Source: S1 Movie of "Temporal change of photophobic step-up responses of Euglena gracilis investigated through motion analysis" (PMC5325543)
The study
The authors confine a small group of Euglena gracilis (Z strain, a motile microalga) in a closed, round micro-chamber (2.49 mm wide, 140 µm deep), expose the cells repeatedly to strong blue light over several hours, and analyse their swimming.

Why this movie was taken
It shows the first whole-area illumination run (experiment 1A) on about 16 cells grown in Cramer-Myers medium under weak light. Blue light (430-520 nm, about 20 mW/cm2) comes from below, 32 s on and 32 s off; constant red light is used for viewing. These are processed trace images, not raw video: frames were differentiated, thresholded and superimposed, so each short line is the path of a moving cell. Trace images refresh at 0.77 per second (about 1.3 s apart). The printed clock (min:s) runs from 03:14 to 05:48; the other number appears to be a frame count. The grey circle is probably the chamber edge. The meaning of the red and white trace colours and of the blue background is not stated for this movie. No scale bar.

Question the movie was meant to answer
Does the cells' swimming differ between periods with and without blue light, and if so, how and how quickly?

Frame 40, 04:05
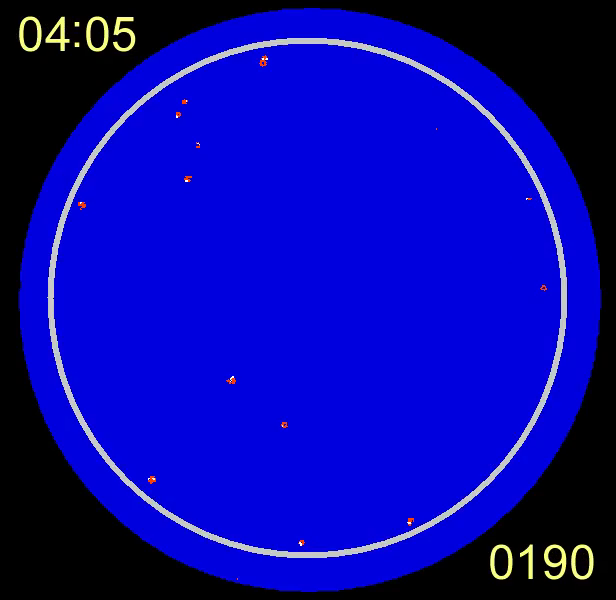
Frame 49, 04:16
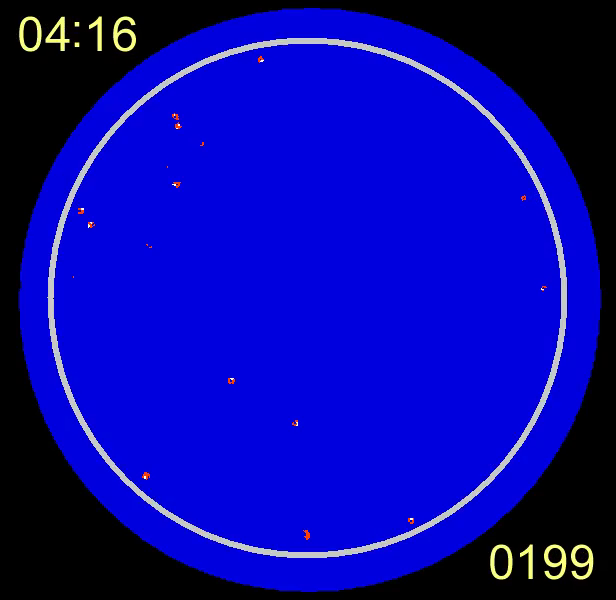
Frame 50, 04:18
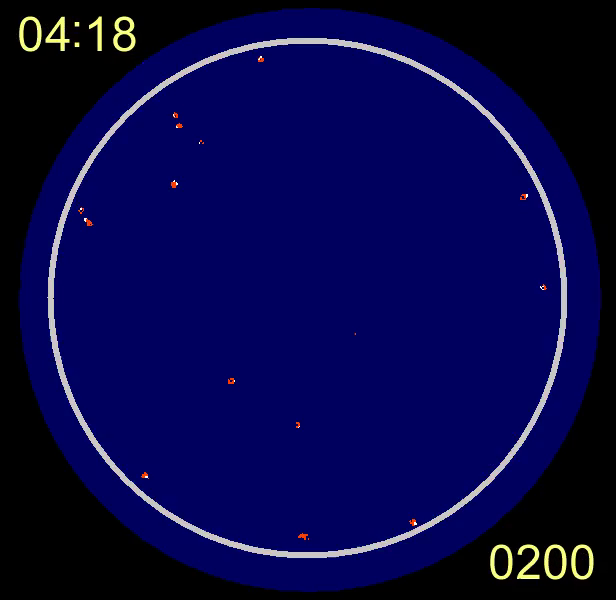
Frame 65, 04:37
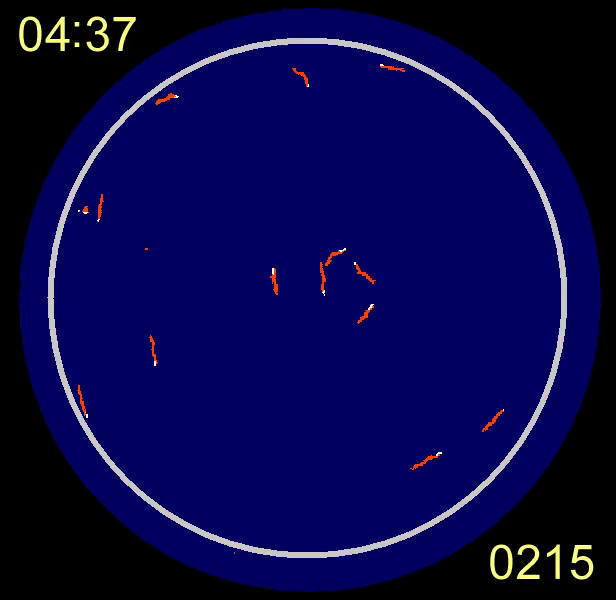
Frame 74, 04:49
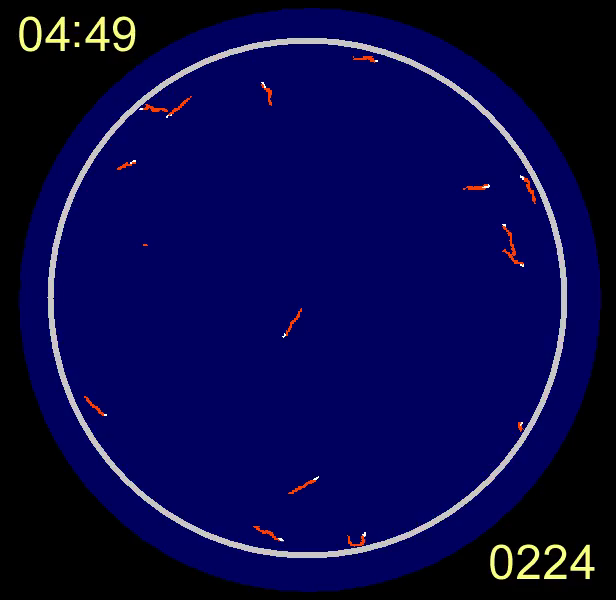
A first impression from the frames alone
A cell stays almost motionless through a whole dark phase, then becomes more active when blue light returns. Seen: a swimmer stops at 03:48 and fades by about 03:54. It remains a nearly fixed faint dot through all 32 s of darkness while the others recover, then gives a clear spot at 04:53 and a fuller one from about 05:04. After the second light-off it swims within about 13-14 s. Inference: it was neither dead nor blind. Blue light itself seems to restart its beat, in the turning mode, and may help it leave a stuck state. Possible causes are a quiescent flagellum restarted by a light-driven cAMP rise, a cell stuck to the floor or ceiling and levered free by turning, or a rounded cell.

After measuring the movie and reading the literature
A stalled Euglena stirs when blue light returns
In a movie of about 16 Euglena cells, one cell that had stalled during a blue flash and stayed nearly still through the next dark period turned on the spot when blue light returned and later swam off, but a second stalled cell restarted in the dark, and the authors already mention resting cells being activated by light.

The claim that blue light restarts a stalled cell is not established. The decisive test, stalled cells with and without a second pulse, cannot be run on this movie. The nearest thing to it goes against the claim: of two cells that stalled in the first pulse, one restarted in darkness. The timing of the other's burst is suggestive but not conclusive (3 of 50 shifted alignments do as well).

The observation itself is real. A swimmer in the left interior stops at the first blue pulse, turns for several seconds and stalls while blue is still on, its trace area dropping from about 36 to about 1 px. It stays in place through the 32 s dark phase at 0-15 px per frame; by frame 72, 13 traces are swimming and only this cell and the second stalled cell remain as short marks. When blue returns, its trace reaches 72 and 61 px, with the others at medians of 43.5 and 39. It then sinks near its dark level before matching the others from frame 86. It dips at light-off as the rest do, and swims about 13-14 s later, at the slow end.

A display effect is unlikely, since a static dot in the second movie does not brighten at light-on, although that dot may be debris. The simplest reading is a live, light-sensitive cell, quiescent or held at a surface, making the usual turning response.

Several measurements weaken the stronger reading. The cell already stirred faintly in the dark. Its burst lasted about two frames. It swam only after blue had ended. The second stalled cell, by the right wall, was silent from frame 37 to 68 and restarted at frame 69 in darkness, perhaps nudged by a swimmer passing about 20 px away. A third cell circled at the left wall and left late, also in darkness.

The source paper names the behaviour: under 10% of cells stopped or rotated only during pulses and were excluded, and resting cells can be photo-activated. Its figures (1-8 opened) show groups or single time points and never this sequence. The same laboratory describes blue-light activation of resting Chlamydomonas, and held Euglena switch beat form at light steps. What is left is a one-cell illustration, a caption slightly too general for pulse 1, and one dark restart. Flagellar state, adhesion and cAMP are untested.

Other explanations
1. Spontaneous slow recovery coinciding with light-on (about 25%). For: 1 of 2 stalled cells restarted in the dark; a wall cell left late in the dark; shift test p = 0.06. Against: largest burst and step both fall at light-on; the light-off dip.
2. Surface adhesion, with turning levering the cell free (about 35% as the reason for stillness; compatible with the main reading). For: position fixed within a few px, away from the side wall. Against: it drifted about 12 px during blue 2 without swimming off; depth and attachment are not visible.
3. Display or threshold change at light-on (under 5%). Against: no jump in the S2 static dot, though that dot is smaller and may be debris.
4. Debris or identity swap (under 5%). Against: continuous frame-by-frame track from swimmer to swimmer at one place.
5. For cell 2, a nudge by the passing swimmer rather than spontaneous restart: possible, not testable without depth.

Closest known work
Nearest: PMC5325543 (source, opened). Same: names photo-induced activation of resting cells, cells that rotate only during pulses, slow recovery and light-off freezing. Left as new: only a single-cell sequence (stall, turning at light-on, later swimming) and one stalled cell restarting in the dark.
PMC4838927 (opened by keyword). Same: resting cells resume swimming under blue light. Differs: those are Chlamydomonas; its Euglena are described as continuing to swim and tumbling in blue.
PMC11588070 (opened by keyword). Same: immobilised Euglena still respond to a light step-up with a turning beat. Differs: cells beating on a micropipette, not quiescent.
PMC13024336 (abstract only). Light raises cAMP in Euglena; nothing in the abstract on restarting still cells.
PMC7528813 (opened by keyword): no matching passage.
Ozasa et al. 2014, Plant Cell Physiol 55:1704 (reference seen in a check, not opened): transient freezing in Euglena; the most relevant unread paper.

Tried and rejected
- Display artefact: made unlikely by the S2 static dot.
- Identity swap: made unlikely by frame-by-frame viewing.
- Blue required for restart: counted against by cell 2 and the late-leaving wall cell.
- Timing significance: the circular-shift test gave 3 of 50, so no significance is claimed. The smaller p value comparing dark with blue frames (2e-6) treats successive frames of one cell as independent, so it is not used.
- The "13 of 14 resume" count: withdrawn because of merged and lost tracks.
- Dark-phase rise: significance lost when the first three frames are dropped.

